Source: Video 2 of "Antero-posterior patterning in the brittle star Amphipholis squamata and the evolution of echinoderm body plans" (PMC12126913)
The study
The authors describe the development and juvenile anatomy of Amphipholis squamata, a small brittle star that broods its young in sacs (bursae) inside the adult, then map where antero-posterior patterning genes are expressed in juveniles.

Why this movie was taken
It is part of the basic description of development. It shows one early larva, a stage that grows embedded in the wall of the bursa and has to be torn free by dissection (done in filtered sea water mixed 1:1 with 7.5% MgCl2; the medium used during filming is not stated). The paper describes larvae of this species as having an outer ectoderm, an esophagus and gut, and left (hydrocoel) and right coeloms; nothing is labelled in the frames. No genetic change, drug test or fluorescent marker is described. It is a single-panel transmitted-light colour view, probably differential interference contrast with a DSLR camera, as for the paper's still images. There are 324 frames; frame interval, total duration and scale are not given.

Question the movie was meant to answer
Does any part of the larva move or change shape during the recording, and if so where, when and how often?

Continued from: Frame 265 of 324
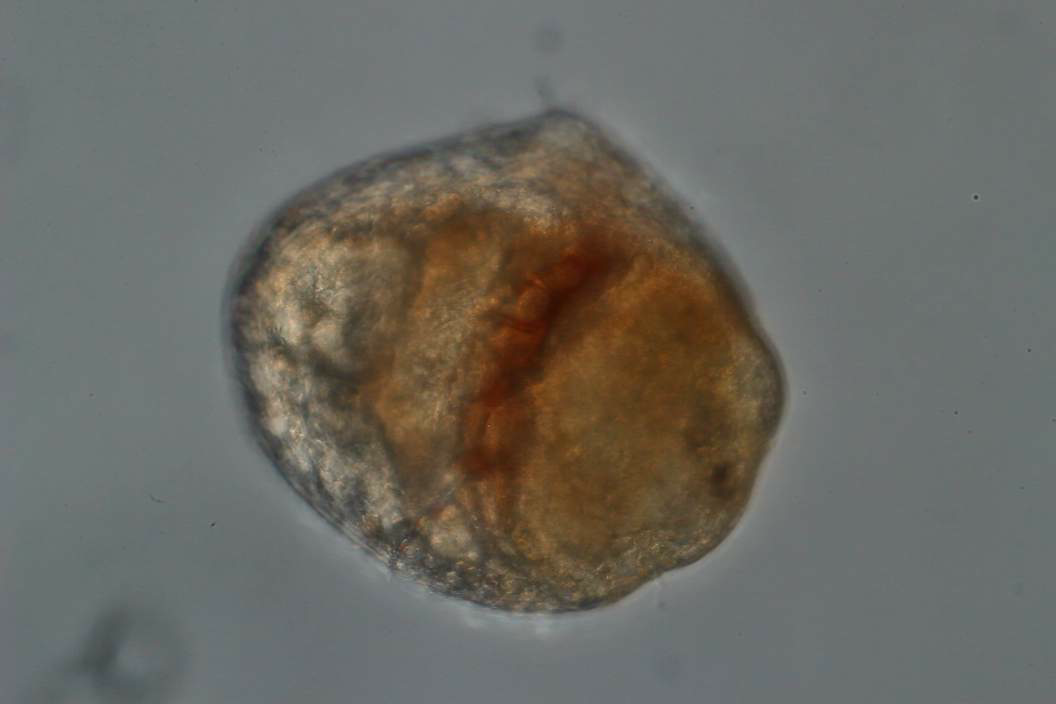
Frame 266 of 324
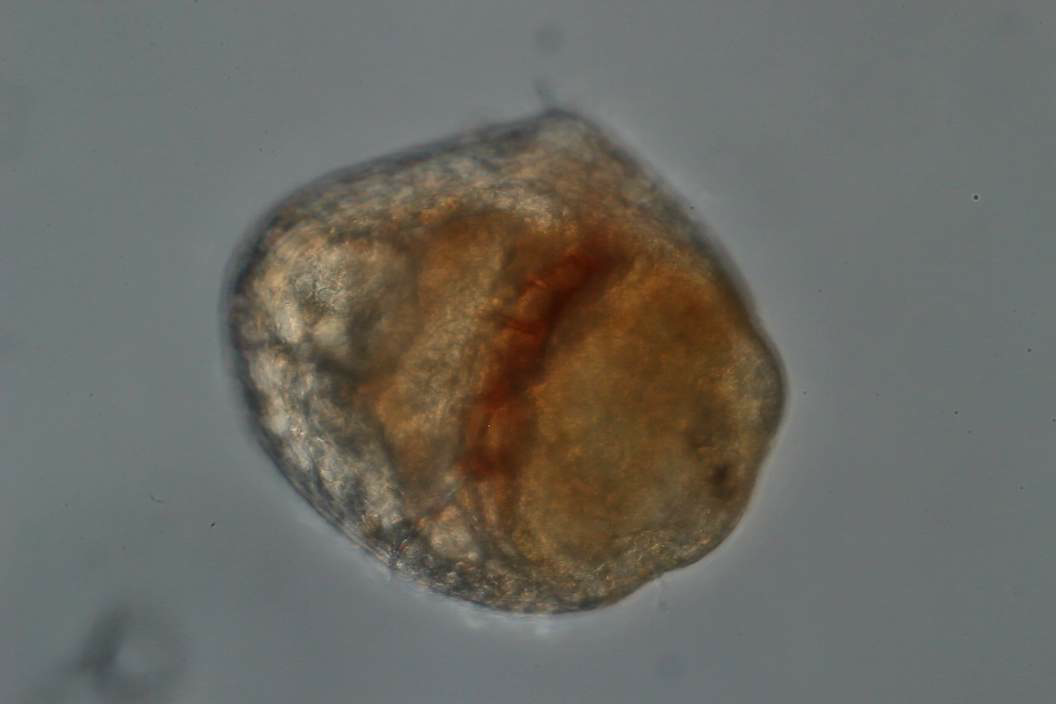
The sac makes its largest single-step change so far. Its long axis drops from about 86% to 81% of the resting length, its lower end rises and carries the pale tissue below with it, and the ectoderm beside it bulges farther out. The tan tissue and red-brown band are pushed another step away, and even the far side of the larva shifts very slightly, so the force now reaches through the whole body. A skipped or longer frame interval could exaggerate this jump, because the frame timing is unknown.

Contractile cells are therefore probably still shortening strongly. The remaining cleft gives way to a rounded, finely textured pale patch, and the border with the tan tissue blurs further. The patch could be sac wall brought into view as the sac rolls, or lining pressed together, and one optical section cannot separate these. Bulging of the ectoderm on one side and displacement of the gut-like tissue on the other fit a sac growing wider as it shortens, with fluid or tissue displaced outward, but no flow is visible.

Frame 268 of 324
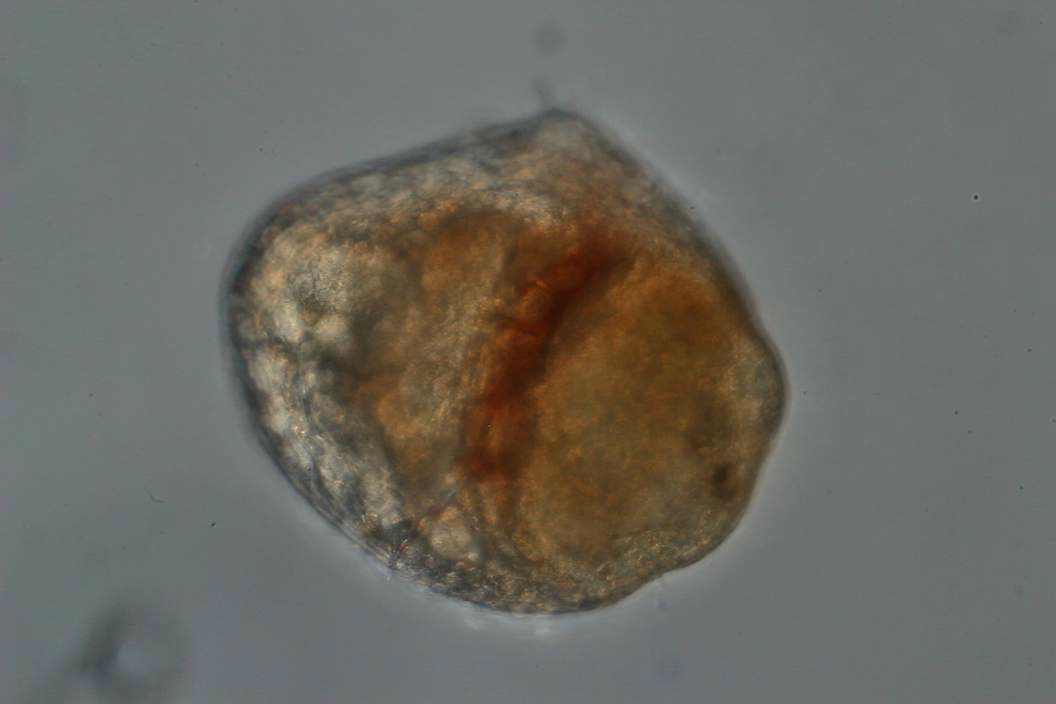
The sac goes on shortening, but the steps are getting smaller. Its long axis reaches about 77% of the resting length, and the ectoderm beside it is bulging almost as far as it will by now seem able to, having moved out by roughly 8% of the sac's resting length. The tan tissue and red-brown band are still being pushed away from the sac, by less per frame than before. The grey, blurred zone on the sac's inner side widens, and its border with the tan tissue largely dissolves, while the textured patch and bright lobes on the outer side change less.

The slowing suggests that the contractile cells are approaching their full shortening, or that the stretched ectoderm and the compressed gut-like tissue are resisting more. The neighbours move away from the sac, so they are being pushed, not dragged along with its wall. The blurred inner side probably means that part of the wall has swung or bulged out of the focal plane. None of this separates an esophagus from a coelom, and no contents visibly pass toward the gut-like mass.

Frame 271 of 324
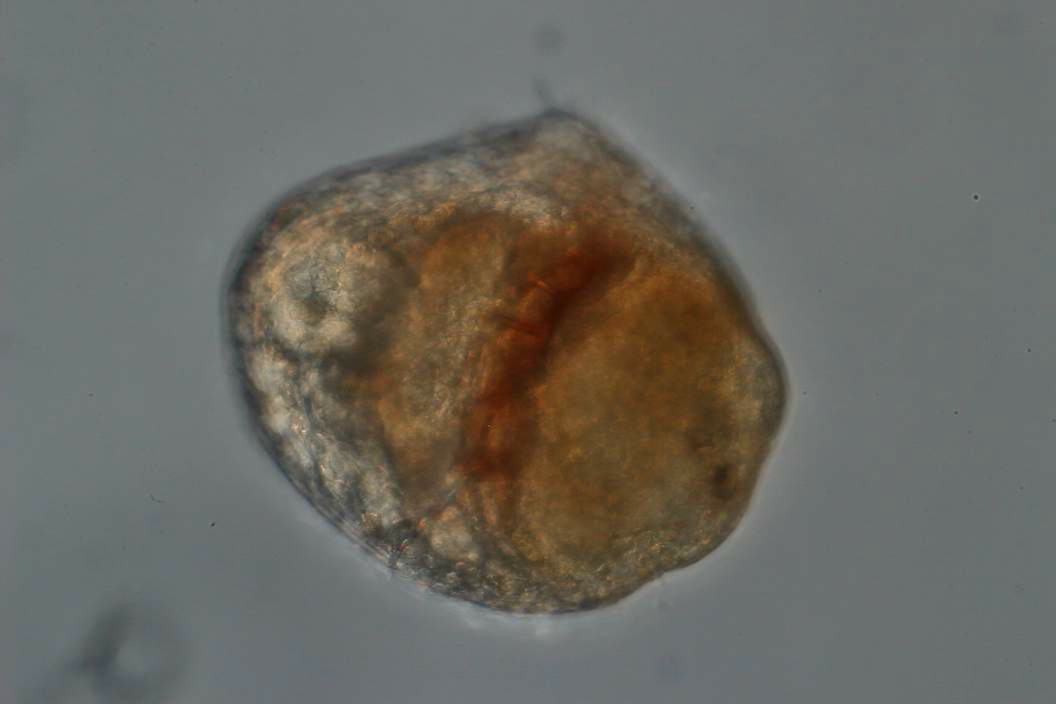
The sac reaches its greatest contraction and begins to recover. Over the first two steps it barely changes: its long axis sits at about 76% of the resting length and the ectoderm at its greatest bulge. In the last step its image changes quickly. The pale wall gathers into a rounded ring, a small dark centre reopens where the finely textured patch had been, the inner border sharpens, and the bright lobes at the lower end are drawn into the ring's outline. The ectoderm beside the sac has started to settle back.

The sac itself has not yet lengthened again, and the tan tissue and red-brown band remain pushed away from it. The first sign of recovery is therefore a rearrangement of the wall and cavity, probably the sac rolling or bulging back into the focal plane as some contractile cells let go, with little loss of end-to-end shortening. The shortening phase took about eight frames, against about five in the first twitch. That the cavity reappears shows its disappearance was reversible, but no flow into or out of it is visible.

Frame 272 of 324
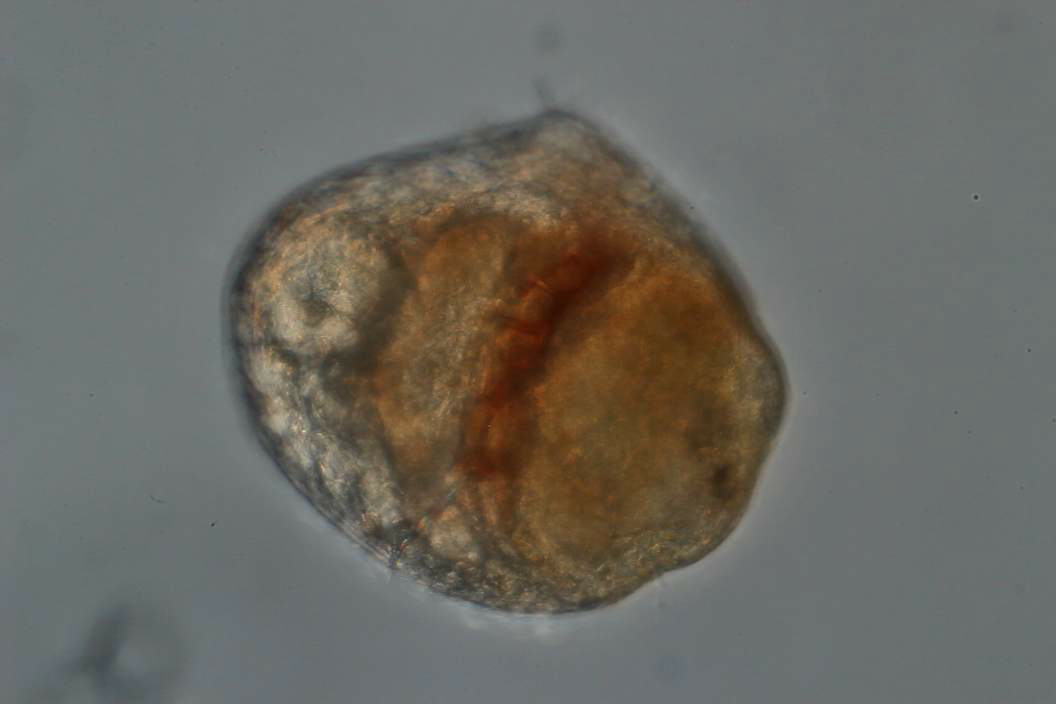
The sac now starts to lengthen again, as its contractile cells probably let go. In this single step the long axis returns from about 76% to 80% of its resting length, and the change runs around the whole sac. The upper inner wall becomes a smooth, rounded edge, the blurred zone beside it resolves into a distinct dark gap separating it from the tan tissue, and the ectoderm on the other side draws back a little. The cavity remains a small, off-centre cleft, not yet the broad, diffuse centre of rest.

The red-brown band and yellow-brown mass are still displaced and have barely begun to return. The gap between sac and tan tissue may exist because the sac's flank withdraws before the tissue it had pushed aside follows. A sac rolling back into the focal plane would also sharpen this border, and no contents visibly move between compartments.

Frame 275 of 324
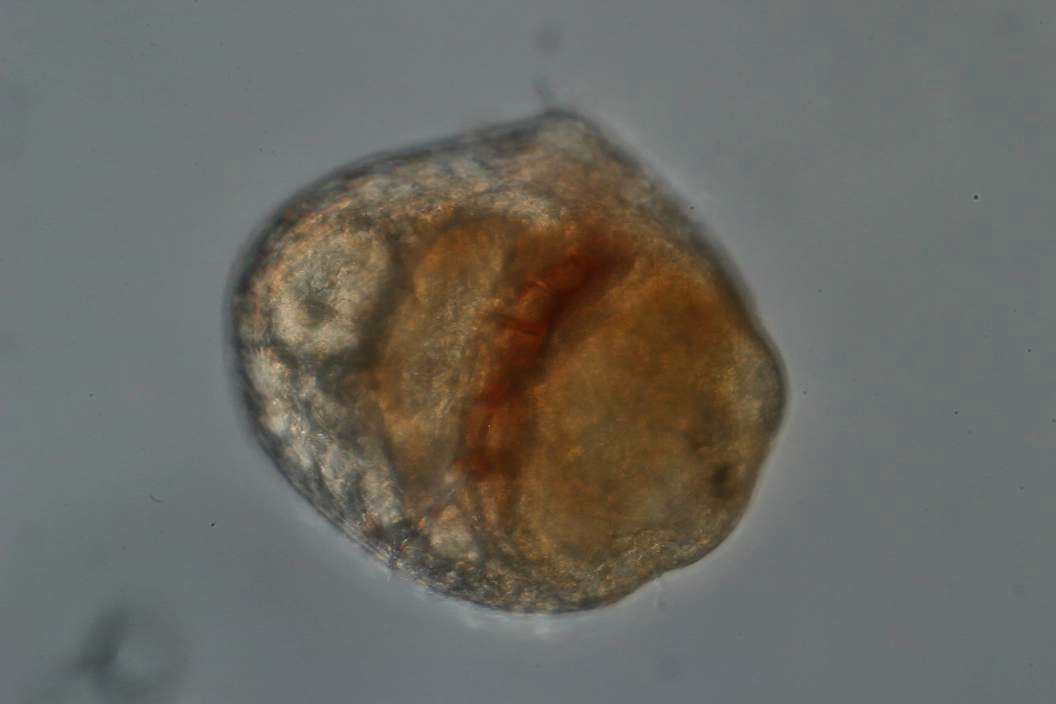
The sac keeps relaxing, and recovery now reaches its length, its cavity and its neighbours. The long axis is back to about 87% of its resting value, so the rounded ring is turning into an oval again, and the lobed lower wall smooths into a continuous rim. The off-centre cleft widens into a larger, softer dark area with a diffuse grey zone above it. The ectoderm has given up about half of its bulge, and the tan tissue and red-brown band begin to drift back toward the sac, more slowly.

Contractile cells that let go while the compressed tissue and stretched ectoderm press the sac back would fit this, with the cavity reopening as the ends move apart. The last of a roll back into the focal plane could also contribute. About 14 frames after onset the sac is still clearly shorter and rounder than at rest, so this recovery is running longer than the whole first twitch. No fluid or contents can be seen entering.

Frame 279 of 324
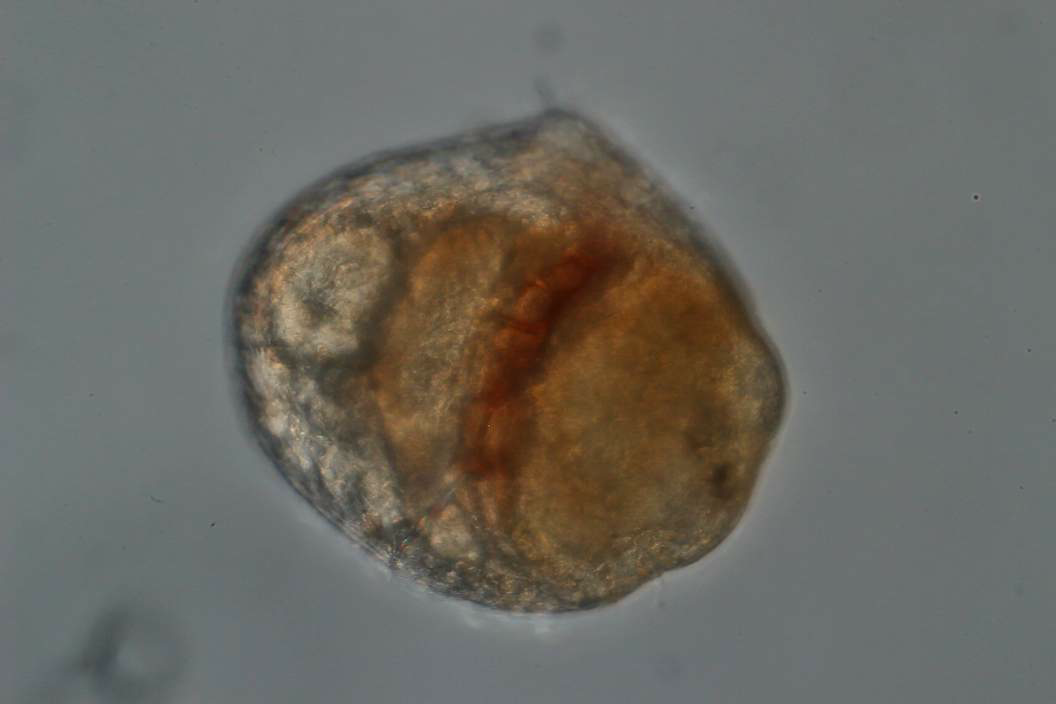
The sac goes on relaxing at a slower pace. It is a rounded oval with a continuous rim whose long axis has regained only about 90% of its resting length, so it has recovered a little over half of what it lost. The cavity goes on softening: the compact dark cleft fades at its edges and blends into the grey zone above it, closer to the diffuse centre seen at rest. The dark gap beside the tan tissue persists, and the tan tissue and red-brown band keep creeping back toward the sac.

The contractile cells have probably let go of part of their tension, leaving the rest of the return to slow release, to elastic recoil of the wall and its neighbours, or to gradual refilling; the frames cannot tell these apart. About 18 frames after onset recovery is under way but clearly incomplete. No renewed squeeze interrupts it, and no contents visibly move.

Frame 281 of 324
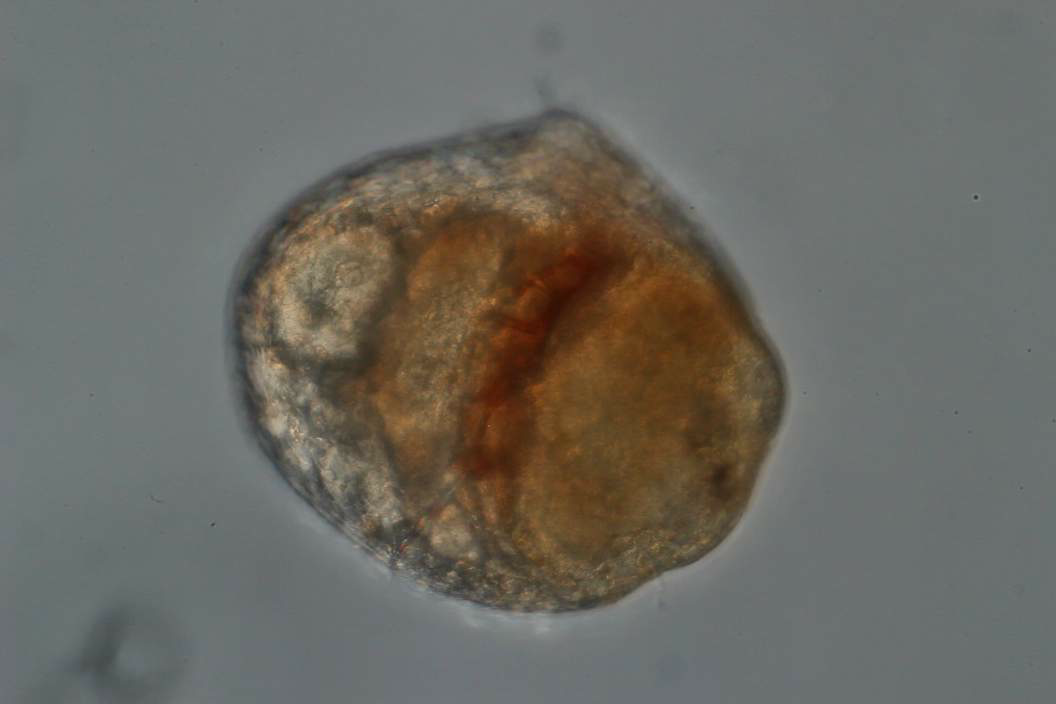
The sac lengthens again in a small second surge, with both of these steps larger than the ones just before. Its long axis reaches about 92% of the resting length, and the tan tissue and red-brown band move back toward it in the same steps. The ectoderm also settles a little further. Contractile cells may be letting go in stages, or tissue that had been held aside may be slipping back; uneven frame timing could also make the release look stepped.

The remaining dark cleft in the lower, outer part of the cavity becomes slightly less compact, and the grey zone above it a little more even. A small rounded contour in the upper, inner part of the sac, already faint two frames ago, stands out a little more clearly. It could be a fold of lining, a cell or a particle in the cavity coming into focus. It does not travel, so it is not evidence of flow or swallowing.

About 20 frames after onset, no new squeeze has begun.

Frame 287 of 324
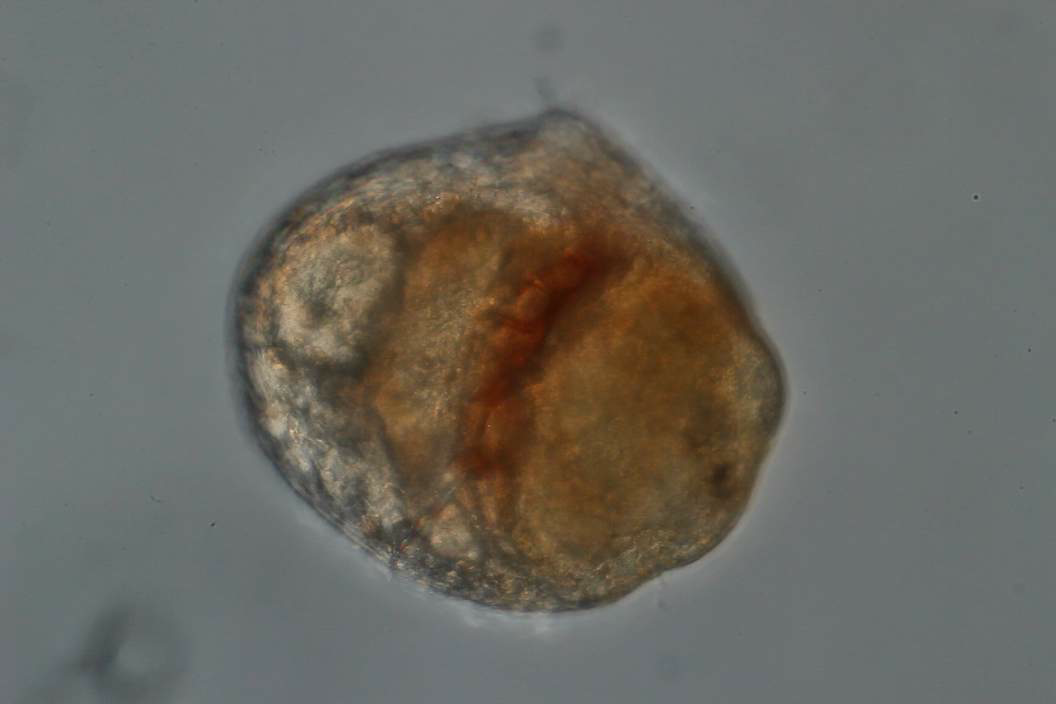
The sac settles into a slow final recovery, about 26 frames after the second movement began. Its long axis is back to roughly 94% of the resting length, and the ectoderm, tan tissue and red-brown band have returned most of the way but still sit slightly displaced. After the first step or two of this interval the changes are gradual. The compact dark cleft in the lower, outer part of the cavity softens and partly merges with the grey zone above it, although a darker spot remains there, so the broad, diffuse centre of rest has not fully returned. The contractile cells may be nearly slack, while the wall creeps back, the lining unfolds or fluid evens out; a last slight tilt could look the same.

The small rounded contour in the upper, inner part fades where it was without travelling. That fits a fold smoothing out or a structure leaving focus better than a particle being swallowed.

No new squeeze begins. The second movement is largely reversed, but more slowly and less completely than the first.

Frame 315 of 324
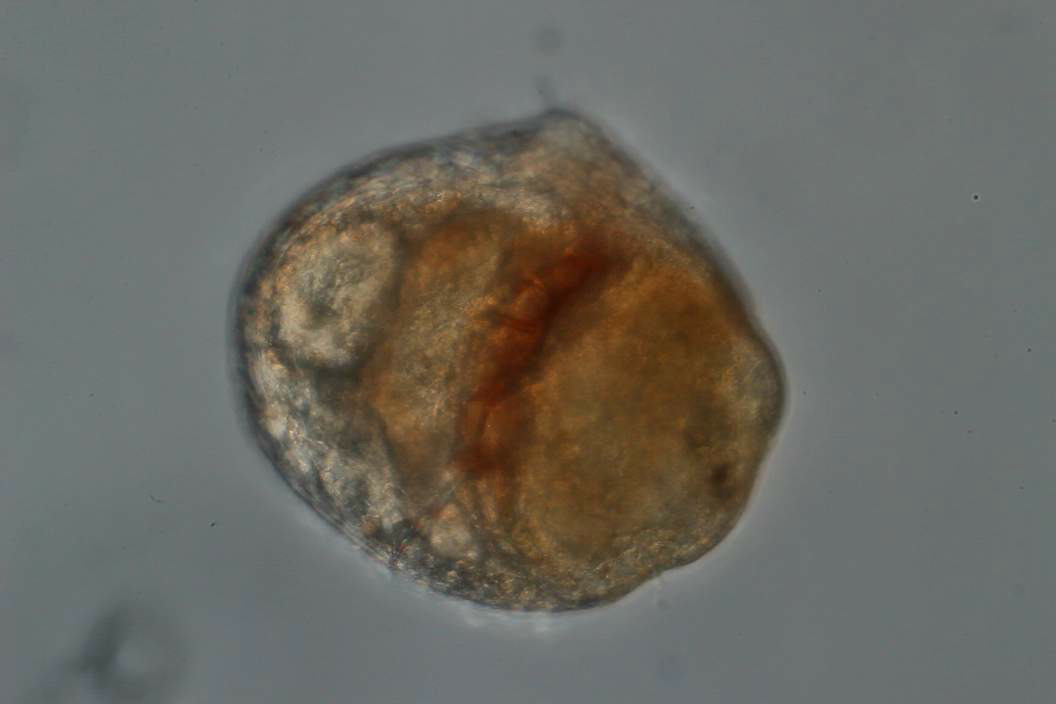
The larva is quiet, and the sac makes no third movement, but it is still creeping back from the second. Its long axis gains another 2% or so, to about 96 to 97% of its resting length, and the ectoderm and tan tissue edge back with it; all three stop just short of where they began. The rounded oval outline, thick wall and the gap beside the tan tissue hold. A small dark spot persists in the lower, outer part of the cavity, probably part of the lumen or a fold in its lining. No wave travels along the red-brown band.

Such a slow approach to rest fits viscous settling of the wall and neighbouring tissue, gradual refilling, or a little tension still held by contractile cells.

About 54 frames have passed since the second onset, so this quiet is expected if the sac moves roughly every 130 frames. On that spacing a third event would fall after the recording ends, so the movie supports recurrent, local movement but cannot test for a regular pacemaker. Nor does the pause help decide between a muscular coelom and an esophagus.

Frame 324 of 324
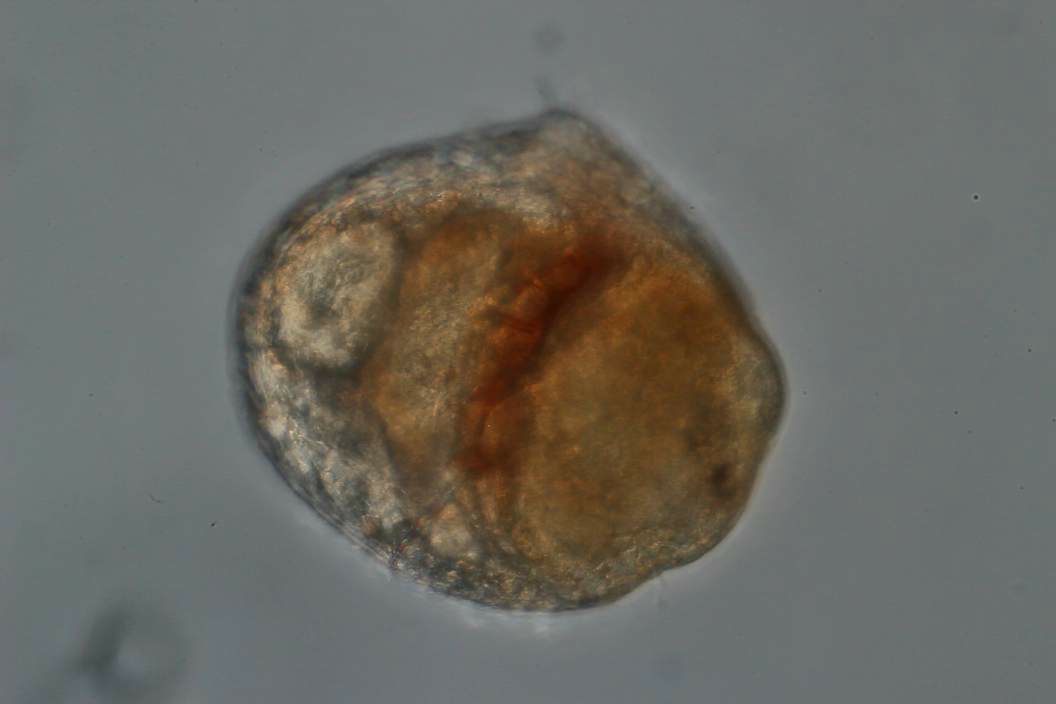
The larva ends the recording quiet, with no third movement and the sac almost, but not completely, back to its resting form. The long axis has regained about 97% of its length, and the ectoderm and tan tissue remain displaced by a trace. The sac's oval outline, thick wall and the gap beside the tan tissue hold. The dark spot in its cavity looks softer at the end, by about as much as neighbouring frames differ, so it shows neither contraction nor flow.

About 63 frames after the second onset, this quiet is still shorter than the earlier pause. Across the movie, the sac is the only clear source of movement, with a small twitch beginning near frame 130 and a much stronger contraction beginning near 261. Intermittent contraction of muscle-like cells in or around its wall is the likeliest cause. Two events cannot establish a rhythm, and with no visible transfer of contents, an esophagus and a contractile coelom both remain possible.

